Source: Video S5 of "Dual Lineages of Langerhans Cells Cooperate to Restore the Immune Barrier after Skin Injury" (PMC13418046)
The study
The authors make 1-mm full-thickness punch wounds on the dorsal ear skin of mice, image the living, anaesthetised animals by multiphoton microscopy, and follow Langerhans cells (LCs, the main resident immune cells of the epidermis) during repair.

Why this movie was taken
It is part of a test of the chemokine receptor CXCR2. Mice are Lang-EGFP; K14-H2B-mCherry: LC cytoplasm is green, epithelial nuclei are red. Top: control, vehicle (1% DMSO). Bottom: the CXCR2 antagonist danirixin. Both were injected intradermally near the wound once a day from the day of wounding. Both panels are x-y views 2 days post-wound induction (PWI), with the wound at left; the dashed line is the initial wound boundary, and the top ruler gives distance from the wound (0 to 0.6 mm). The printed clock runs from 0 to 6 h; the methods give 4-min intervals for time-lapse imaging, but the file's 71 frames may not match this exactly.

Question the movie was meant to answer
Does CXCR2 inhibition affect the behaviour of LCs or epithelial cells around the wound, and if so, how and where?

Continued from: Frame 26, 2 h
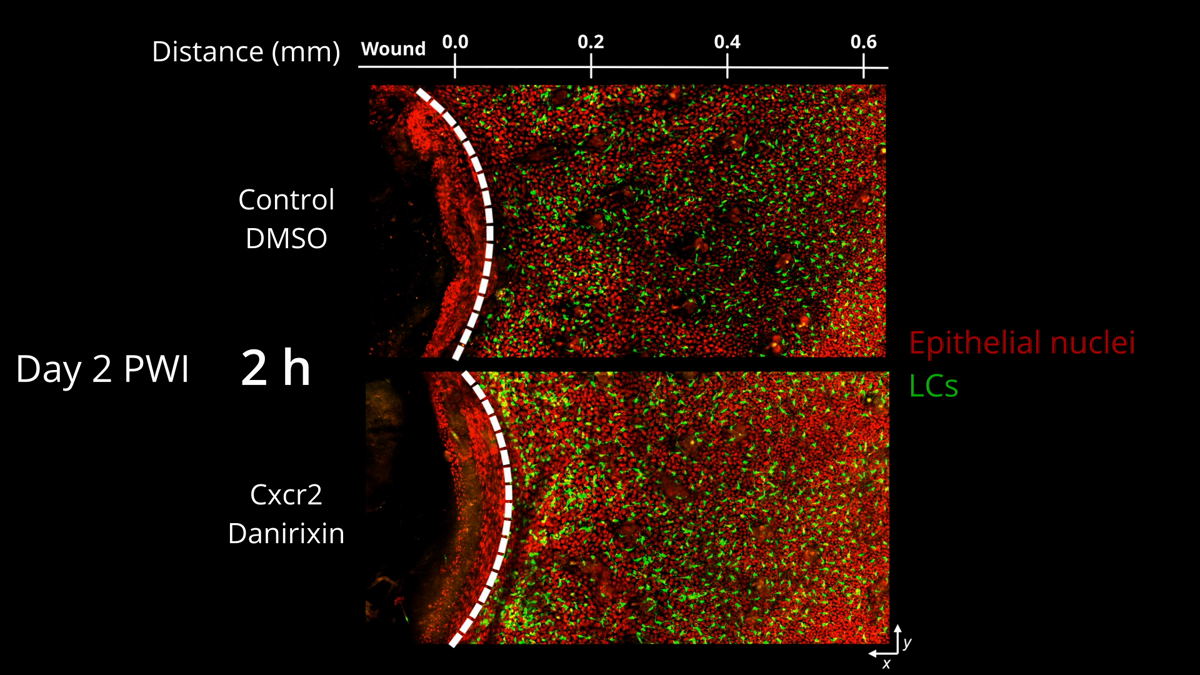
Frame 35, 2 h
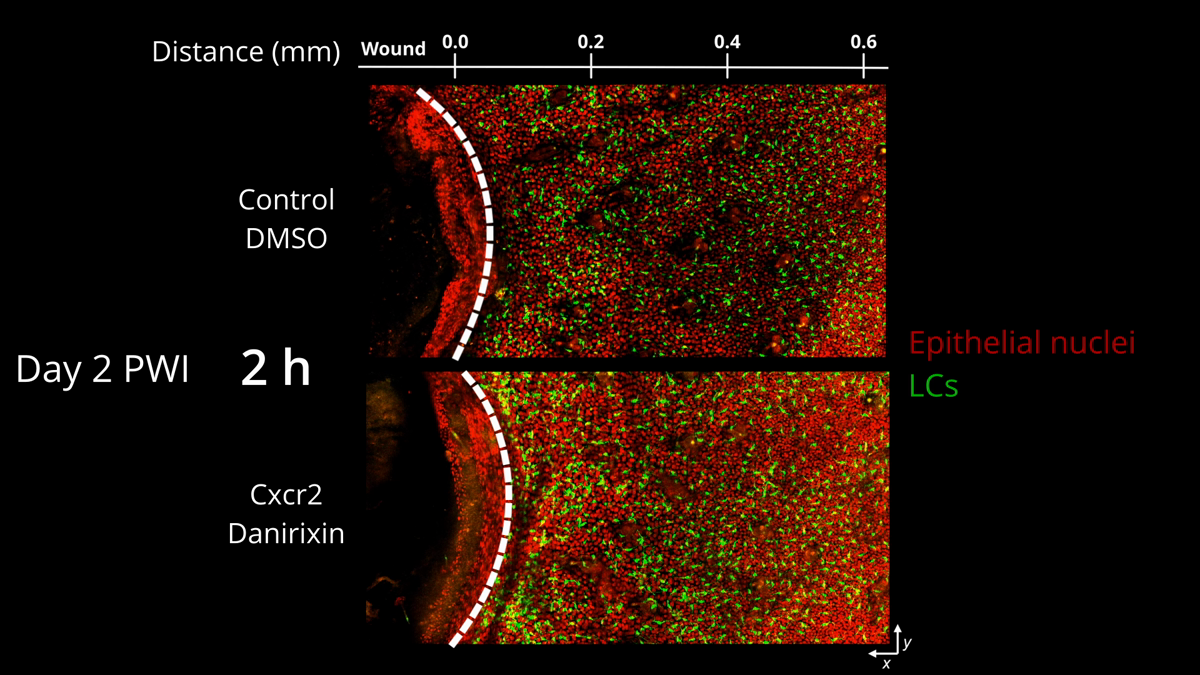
Keratinocytes in the two treatments now begin to differ in speed. Over these 45 min, nuclei 0.1 to 0.3 mm from the wound advance about 2.2 µm in the control, as before, but only about 1.3 µm in the danirixin-treated skin. Both move toward the wound, while their tongues keep their reach and stay essentially free of LCs. LCs follow the control sheet by about half its step and barely move in treated skin.

About 0.45 mm from the treated wound, a branched cluster of several LCs changes form. A neighbour that had been reaching toward it straightens into a thick process about 20 µm long that appears to meet the other LCs. The LCs and nuclei around it keep their places, so this is a real extension and probably local probing or LC-to-LC contact, well outside the moving sheet.

The LC patch along the crease keeps its overall signal, so dispersal is not supported.

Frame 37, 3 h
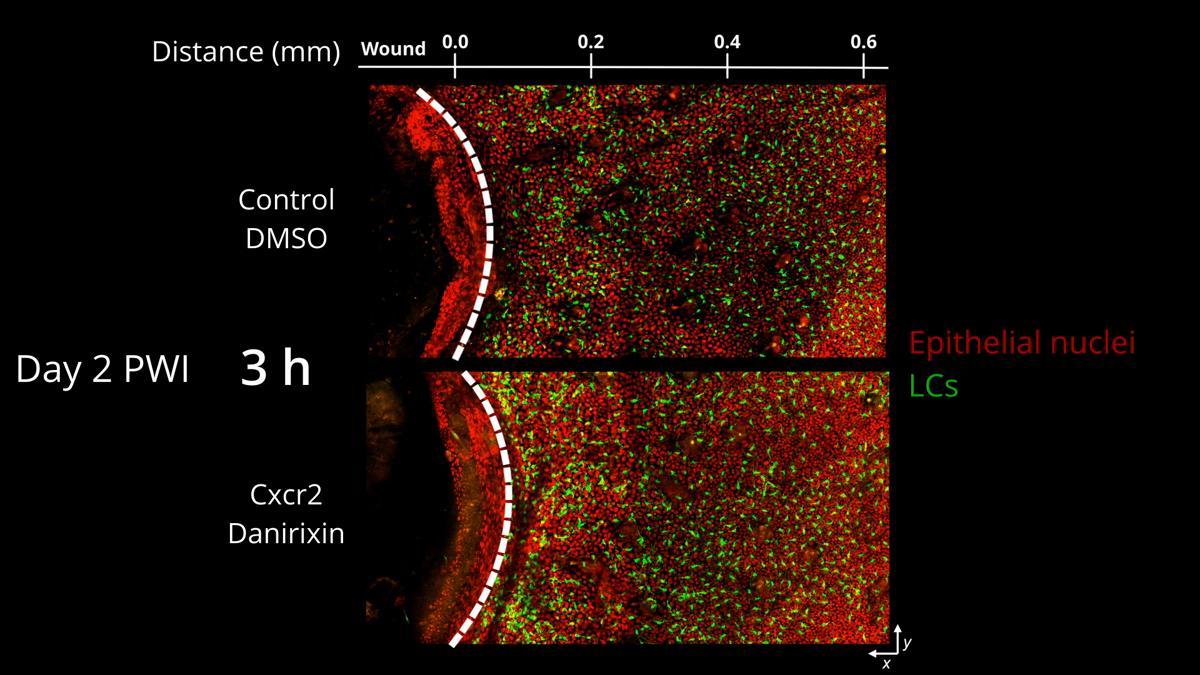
Keratinocytes in the control move another 1.5 µm toward the wound as the clock turns to 3 h, the midpoint of the movie, while those in the danirixin-treated skin gain only a few tenths of a micrometre. Their totals since 0 h are now roughly 10 and 7 µm. The treated sheet kept pace for about 2 h and has since slowed; one such difference could reflect CXCR2 blockade, the state of the animal under anaesthesia, or normal variation between wounds.

LCs move with the control sheet in this interval but show no clear net step in treated skin. Neither tongue gains visible reach or LCs.

The branched LCs about 0.45 mm from the treated wound keep their arms and contact, which fits LCs settled in a static outer sheet while their dendrites probe. In the treated skin beyond 0.3 mm, nuclei and LCs both dim, the same shared fluctuation as before.

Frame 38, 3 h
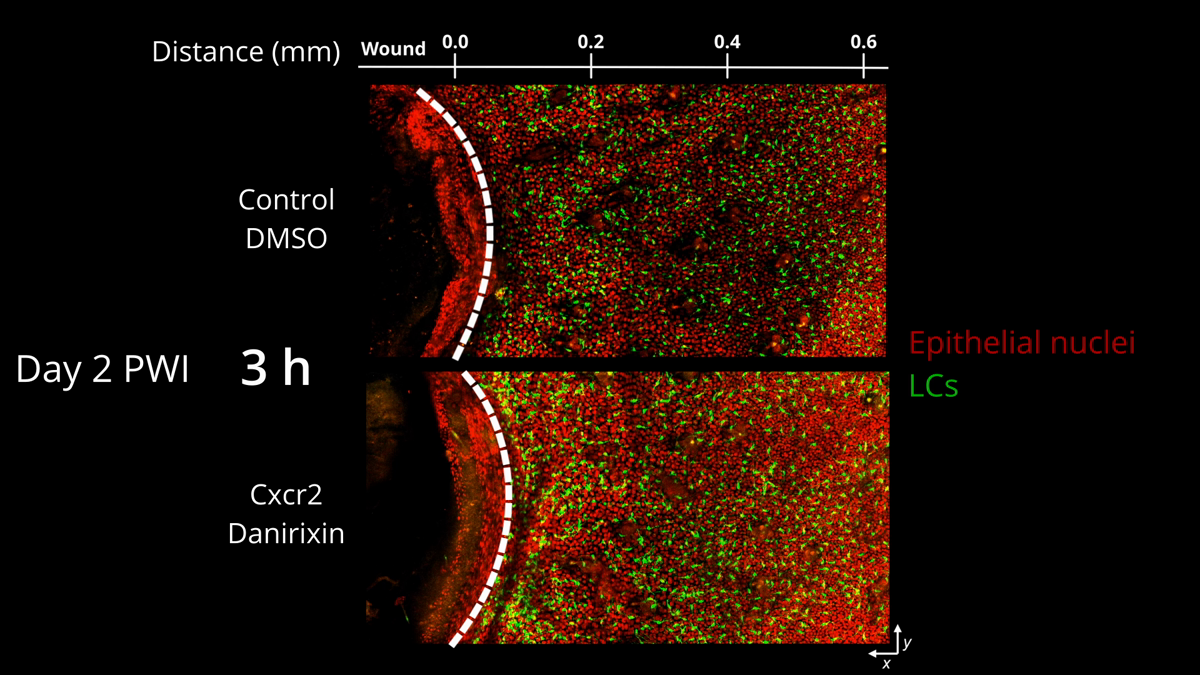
Keratinocytes and LCs make no advance that can be resolved in this 5-min step. The control tissue within 0.3 mm shifts about half a micrometre back from the wound, nuclei and LCs together, which is probably a small tissue movement and does not reverse the migration of the past 3 h. Both tongues keep their reach without gaining LCs.

In the danirixin-treated skin, the branched LC cluster about 0.45 mm from the wound keeps its arms and its place. It lies where the sheet itself hardly moves, so its stillness says little about how LCs nearer the wound behave. Nuclei and LCs around it brighten together without rearranging, so neither division nor LC loss is indicated.

The coarser nuclear pattern nearer the wound is present in the control as well as in treated skin. If this gradient marks wound activation, it does not appear to depend on CXCR2 blockade.

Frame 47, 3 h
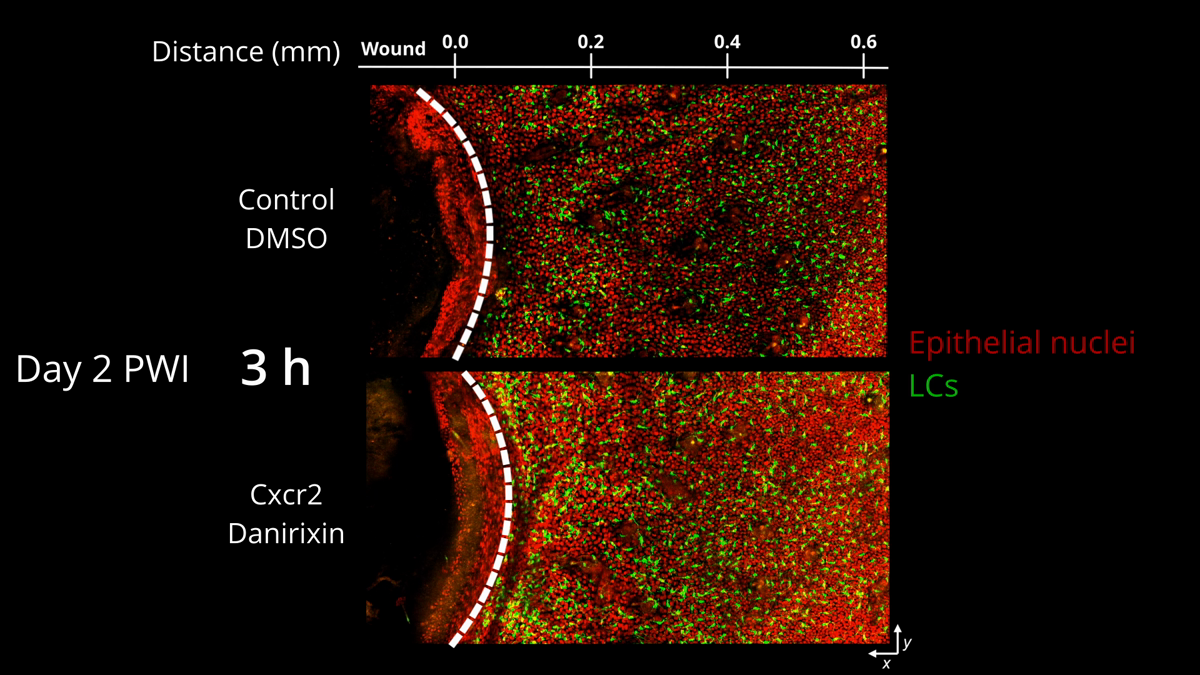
Keratinocytes in the control keep migrating, with nuclei 0.1 to 0.3 mm from the wound advancing about 2 µm in these 45 min, against roughly 0.5 µm in the danirixin-treated skin. The control has now covered about 11 µm since 0 h and the treated sheet about 7.5 µm. Both tongues keep their reach and stay essentially free of LCs.

Control LCs advance about half as far as their keratinocyte neighbours, and treated LCs show no net advance, so the gap between each LC and the cells it started beside keeps growing. LCs may grip passing keratinocytes only weakly, or lie above the basal layer: in mouse scratch wounds only basal cells migrate and suprabasal cells stay (PMC7723264).

The branched LCs about 0.45 mm from the treated wound keep their dendrites, and nuclei between 0.25 and 0.45 mm become slightly brighter along with the LCs among them.

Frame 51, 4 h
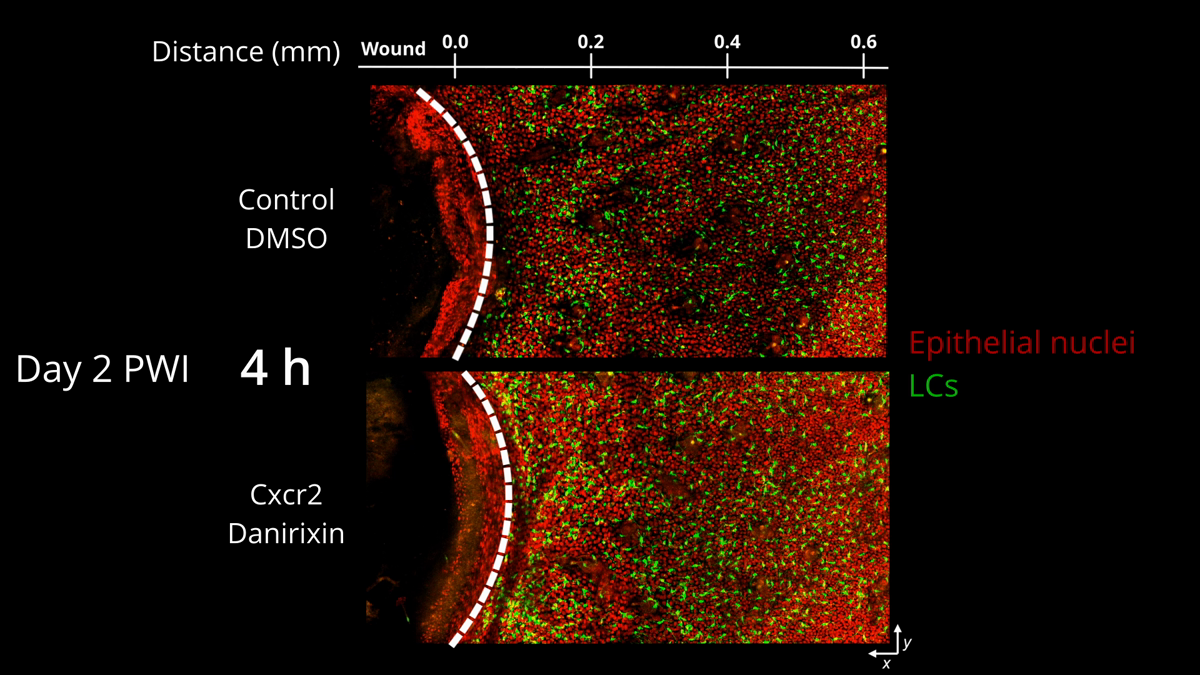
Keratinocytes in the control advance about another 1 µm toward the wound as the clock turns to 4 h, and those in the danirixin-treated skin about a third of that. Control LCs follow by about 0.7 µm; treated LCs show no clear step. Neither epithelial tongue visibly gains reach or LCs.

Hair follicles in both treatments are close to where they began, most within a few micrometres, although nuclei beside them have moved much farther. Their openings are continuous with the epidermis and their bases sit in the dermis, so wound contraction would have carried follicles along. It can therefore contribute little to the movement: the keratinocytes are crossing the dermis and streaming around fixed obstacles, as they do in scratch wounds (PMC7723264).

In the treated skin, nuclei and LCs within about 0.2 mm both dim slightly, so the fading of a fine strand beside a follicle near 0.3 mm is not evidence of dendrite withdrawal.

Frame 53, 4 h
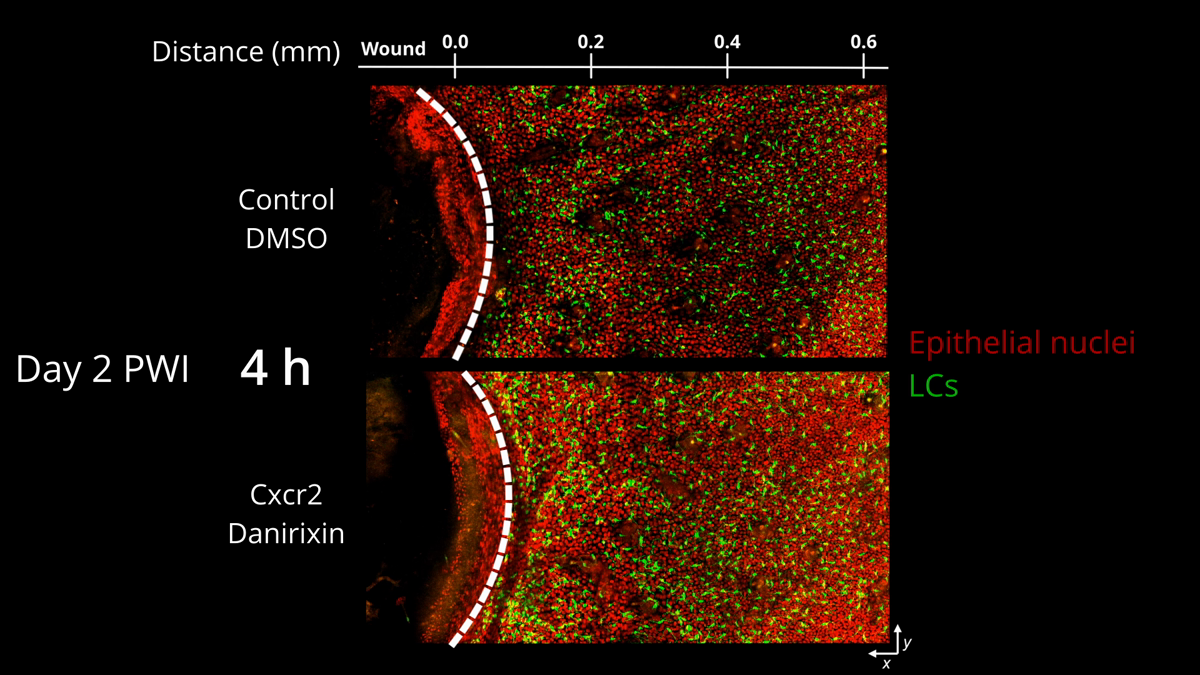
Keratinocytes add only about 0.3 to 0.4 µm toward the wound under either treatment over these 10 min, near the limit of detection, on top of roughly 12 µm since 0 h in the control and 8 µm in the danirixin-treated skin. Neither epithelial tongue reaches visibly farther or gains LCs, and LCs beyond 0.5 mm stay beside the same follicles and neighbours.

In the treated skin, nuclei within about 0.2 mm brighten, and the LCs among them brighten slightly too, so LCs are not thinning out along the crease and I see none leaving the margin.

Danirixin has been given since wounding, so any effect on how LCs or keratinocytes reached these positions could have built up over two days. What the movie tests is ongoing movement, and there the treated sheet has lagged since about 2 h, too late and in too few animals to assign to CXCR2.

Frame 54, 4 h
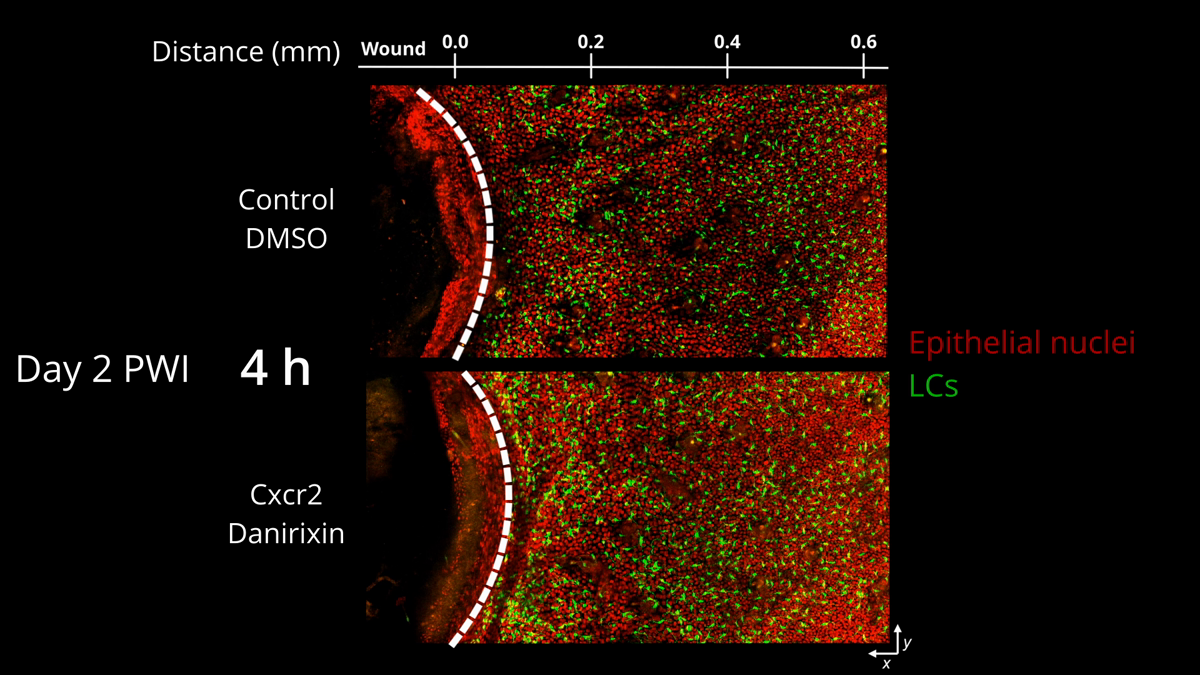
Keratinocytes in the control shift about 0.5 µm toward the wound in this short step and those in the danirixin-treated skin about 0.2 µm, with neither tongue gaining visible reach or LCs. In the treated skin, a tight group of branched LCs about 0.3 mm from the wound, just above a follicle, keeps its place and much the same arms. These LCs are neither dispersing nor rounding up, as LCs often do before leaving the epidermis, so they are probably still attached to the surrounding cells even as keratinocytes near them creep past.

LCs along the crease near the treated margin dim slightly, and so do the nuclei around them and the sheet far away, which repeats the earlier shared fluctuation.

Steps this small add up: at the control rate of about 3 µm per hour, a keratinocyte crosses one cell diameter in roughly 3 h.

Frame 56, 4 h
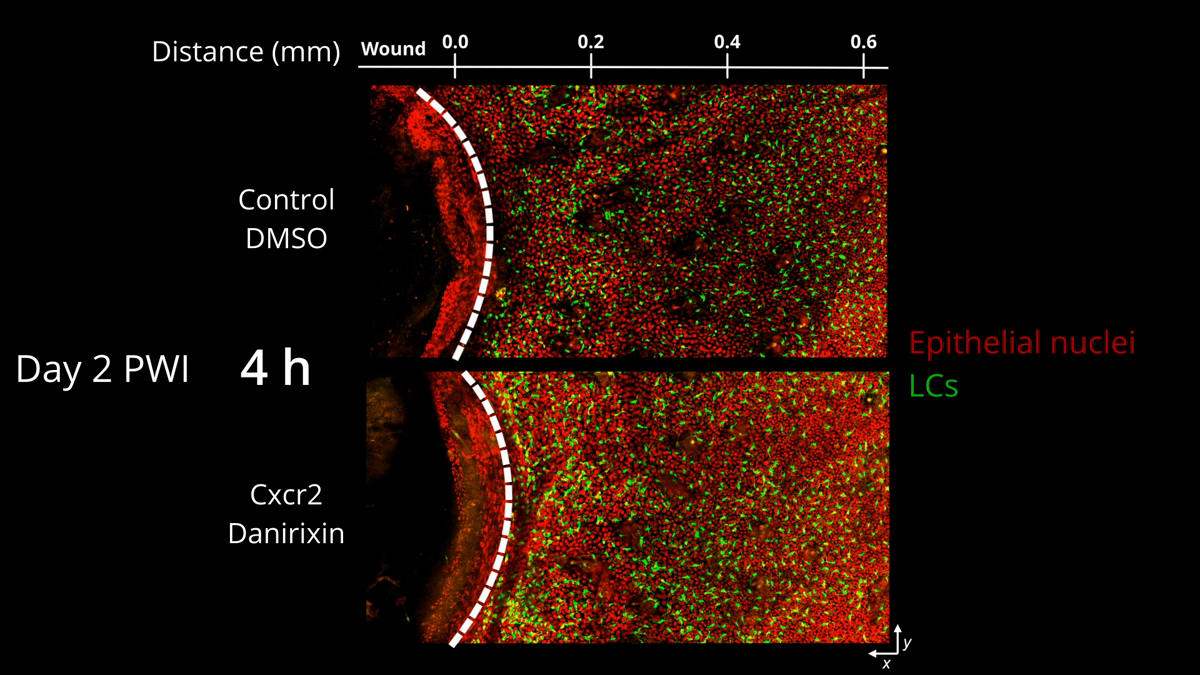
Keratinocytes show no net step that can be resolved over these 10 min: nuclei near both wounds move no differently from the still tissue beyond 0.5 mm, which leaves about 13 µm of progress since 0 h in the control and 8 µm in the danirixin-treated skin. Neither tongue visibly gains reach or LCs. In the treated skin, the group of branched LCs about 0.3 mm from the wound keeps its position and most of its arms, so these cells have neither dispersed nor rounded up.

Treated keratinocyte nuclei between about 0.1 and 0.3 mm brighten without rearranging, and the LCs among them brighten as well, so neither cell growth nor LC loss is indicated. The coarser nuclear pattern near the wound has persisted through several such swings in brightness, so it probably does reflect the tissue.

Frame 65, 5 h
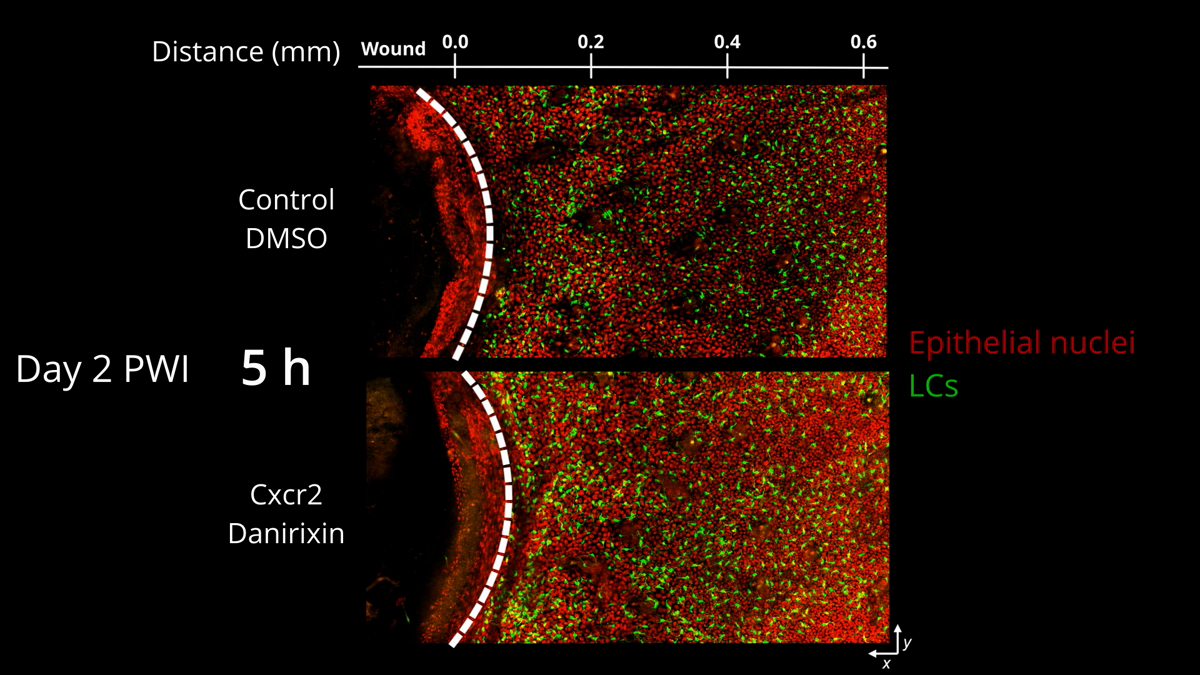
Keratinocytes in the control advance about 2 µm toward the wound over these 45 min as the clock passes 5 h, while those in the danirixin-treated skin manage about 0.7 µm. The control sheet holds its pace near 3 µm per hour; the treated one has fallen to about 1 µm per hour. LCs again trail: about 1.3 µm in the control and little or nothing in treated skin. Neither tongue gains visible reach or LCs.

In the treated skin about 0.45 mm from the wound, the LC cluster loosens: the neighbour that had reached into it draws back and lies flat, leaving a gap, while the other LCs and the nuclei around it stay put. Such reversible contact fits LCs that probe locally inside a static sheet.

Because LCs trail the keratinocytes, they are not crawling ahead into new epithelium. If they populate it later, they may be carried in behind the front.

